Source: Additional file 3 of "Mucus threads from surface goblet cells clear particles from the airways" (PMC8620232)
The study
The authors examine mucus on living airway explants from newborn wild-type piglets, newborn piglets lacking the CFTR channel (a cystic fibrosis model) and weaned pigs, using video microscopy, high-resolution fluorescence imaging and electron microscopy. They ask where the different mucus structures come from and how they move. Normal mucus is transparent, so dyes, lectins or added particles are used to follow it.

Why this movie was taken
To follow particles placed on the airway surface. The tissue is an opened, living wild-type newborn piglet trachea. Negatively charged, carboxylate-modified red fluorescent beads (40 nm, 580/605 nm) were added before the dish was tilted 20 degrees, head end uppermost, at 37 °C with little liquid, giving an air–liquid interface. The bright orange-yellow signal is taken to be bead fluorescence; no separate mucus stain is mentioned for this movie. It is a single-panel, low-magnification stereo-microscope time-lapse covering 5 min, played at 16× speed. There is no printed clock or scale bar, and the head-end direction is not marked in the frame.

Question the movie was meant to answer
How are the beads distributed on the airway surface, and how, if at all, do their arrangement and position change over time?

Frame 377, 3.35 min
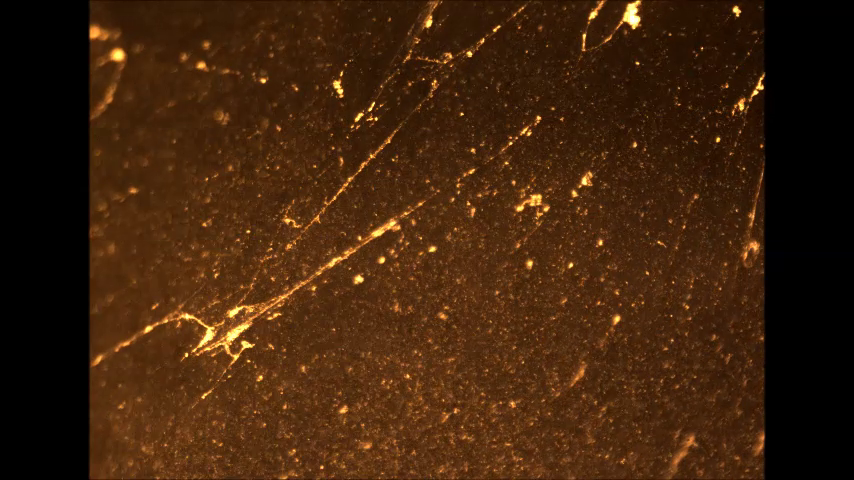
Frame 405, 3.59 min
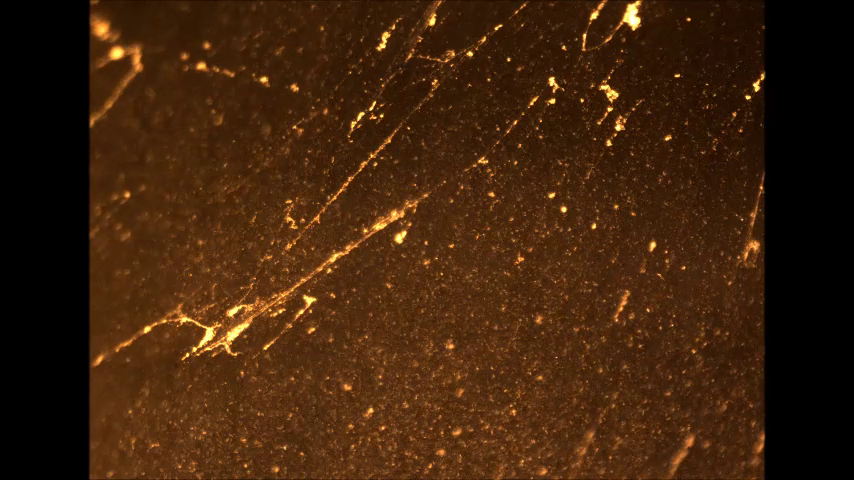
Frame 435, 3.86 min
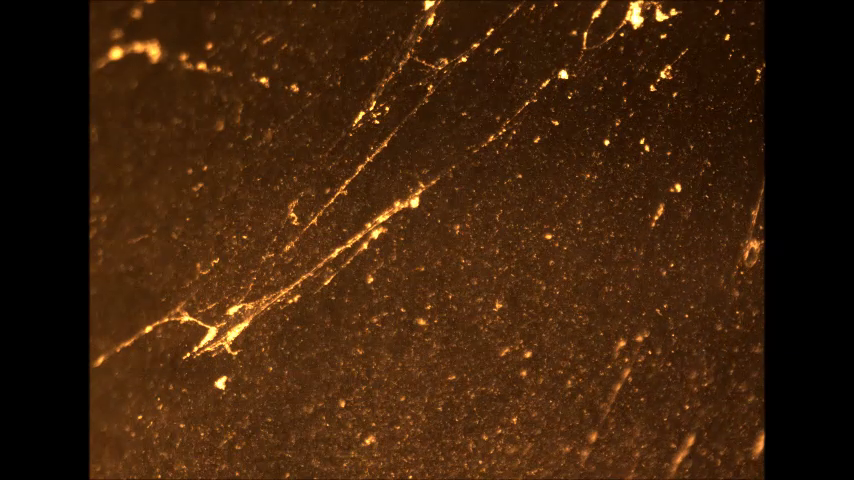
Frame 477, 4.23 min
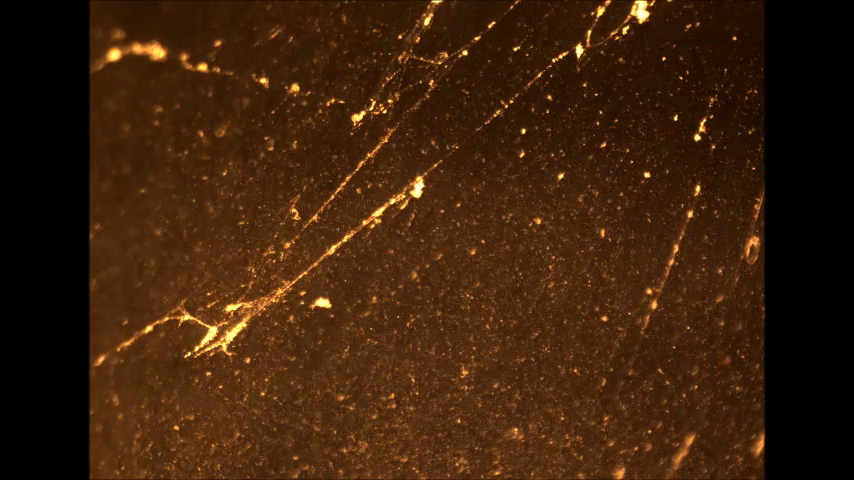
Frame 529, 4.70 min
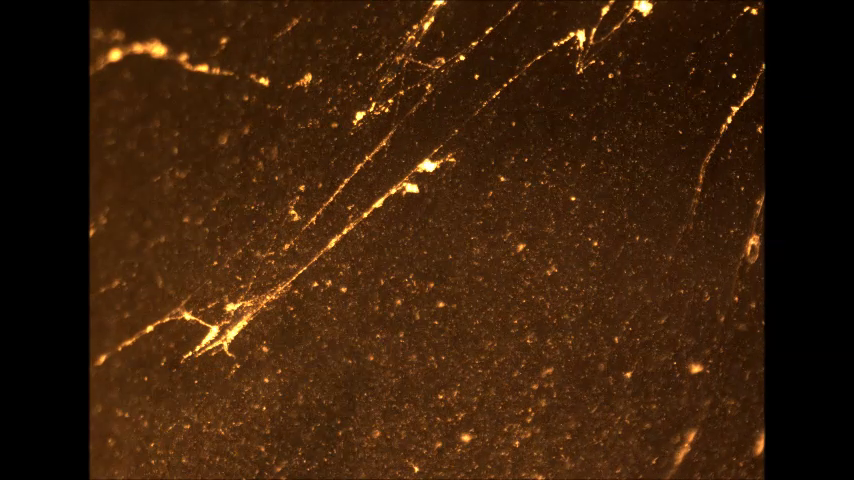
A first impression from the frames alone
Captured clumps veer sideways onto the limb near its tip, suggesting an unseen capture zone. Round clumps first run parallel to the limb. One then slows, and its path turns steeply toward the limb before it touches the tip (about 3.4-3.9 min). The later bright free clump's path also steepens and converges on the limb from about 4.3 min, before visible contact. A bead-poor mucin halo or fine mucin links around the limb could reel pieces in, which would make the sticky object wider than its beaded core. Local flow converging on the limb is the main alternative, but other pieces pass nearby uncaught.

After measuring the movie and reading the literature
One mucus clump braked before visible contact
On a living pig windpipe, one of three tracked pieces that joined a held mucus strand was braked just before it visibly touched, perhaps by an unseen thread, while the sideways turn of all three largely, but not wholly, follows a bend in the surrounding stream.

The reader saw clumps leave a path parallel to a held mucus limb, turn onto it before touching, and proposed an unseen capture zone. Deciding this needs a mucin label and tracers at the same height. Neither exists in this movie, and the control before the limb reached the turning site had too few tracks.

What is seen: after removing duplicates, one image is one second and jitter is below 1 px. Three joining events were tracked, with motion measured along and toward the slowly rotating limb. All three turn before contact, but only one of three brakes before contact. There, a small leading clump fell from about 7 to 0.5 px/s some 21 px from the limb axis; the main clump ran into it, and the pair crept on at a heading of up to 75 degrees, touching the bright tip 14-17 s later. The late bright clump, the reader's second case, did not slow until visible contact, nor did a rod-shaped piece.

The stream bends in the same region, from about 40 to 51-53 degrees, and pieces well away from the limb head 49-60 degrees. Uncaught pieces 30-80 px off drift sideways at about 1.07 px/s, within the joining pieces' 0.5-1.5. This probably supplies most of the turning. But some measurements go against it: at matched distance free pieces drift at only 0.74 px/s against 1.05-1.35 for the late clump, and that clump turned about 11 degrees more than its neighbours at f492. A small pull or converging flow is not excluded.

For the one braking event, a thin thread hanging from the tip is my preferred but untested cause. Specks lie between clump and tip, and specks ahead on the path also decelerate. No filament is resolved, and a slow patch would look similar: 4 of 11 other nearby pieces also slowed. Seven did not, and three of these were followed well past the tip, which argues against a general halo.

In file 4 the single tracked docking slowed only at contact, so off-core braking is 0 of 1 elsewhere. The lectin movies show docking without an obvious wide halo, by eye only.

The source paper already says threads are barely visible here and gather on slower formations, and Fig. 2A marks this limb as thickening. Tethering of moving mucus by goblet-cell threads has been proposed, and strands are known to capture particles. What is left is a single measured case of braking off the core: a new case of a known kind, with its cause open.

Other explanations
A. Slow local flow or surface patch beside the tip. For: 4 of 11 other nearby tracks also slow, one already at d 37. Against: B and C cross nearly the same place at 5-6 px/s, though 20-100 s later. About 25% for event 1.
B. Active elastic reeling-in. For: the sideways excess at matched distance and the rise to 1.5 px/s at d 12. Against: the same sideways speed is found in uncaught pieces at d 30-80. About 20%, mostly as a small addition.
C. Broad bead-poor mucin halo braking everything near the limb. Against: B and C cross without braking, 7 of 11 nearby pieces do not brake, 3 certainly pass on. About 8%.
D. Local flow converging on the limb. For: sideways drift is toward the limb up to d 80 and vanishes at d 80-120. Not separable from the general bend here. About 30%, overlapping with the stream explanation.
E. Different heights of clumps and tracers: untestable in one plane; upward and downward movers coexist.
F. Jitter, focus, duplicate frames: excluded as cause of turns this large. About 1%.

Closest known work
Nearest: PMC8620232 (opened), same movie; barely visible threads and assemblies gather onto larger slow formations. Left as new: the measured approach paths, with braking off the core in 1 of 3 events.
PMC5596833 (opened in passages): piglet trachea, beads about 1 mm/min, bundles 0.3 mm/min, hold-back suggested to be by goblet-cell MUC5AC. Same idea of hold-back; differs in object (bundles).
PMC10661087 (opened in passages): model in which strands stick to tethered MUC5AC threads, turn and slow. Same kind of mechanism; simulation, different object.
PMC13345036 (opened in passages): pig trachea, small particles in strand-like shapes capture 102 um particles. Same capture; no such lateral-approach measurement in the passages read.
PMC9060506 (abstract only): recoil of particles in CF pigs, tested as an effect of elastic strands.

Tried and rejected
D's track after s215 follows the merged A+D body and is used only before that. Percentile projections for a standing thread gave faint streaks, no filament. Free-piece bins pool s160-300 because tracks are few; the d 5-15 bin includes material already caught. Automatic links may swap identity in long tracks. Two passing tracks used in an earlier draft are withdrawn: 1230 came within 12 px of a clump track and may be mislinked, and 1271 ends beside the limb, fate unknown. Limb rotation (33.5 to about 41 deg) was corrected for direction; speeds are in the lab frame. The early-time control failed for lack of tracks.

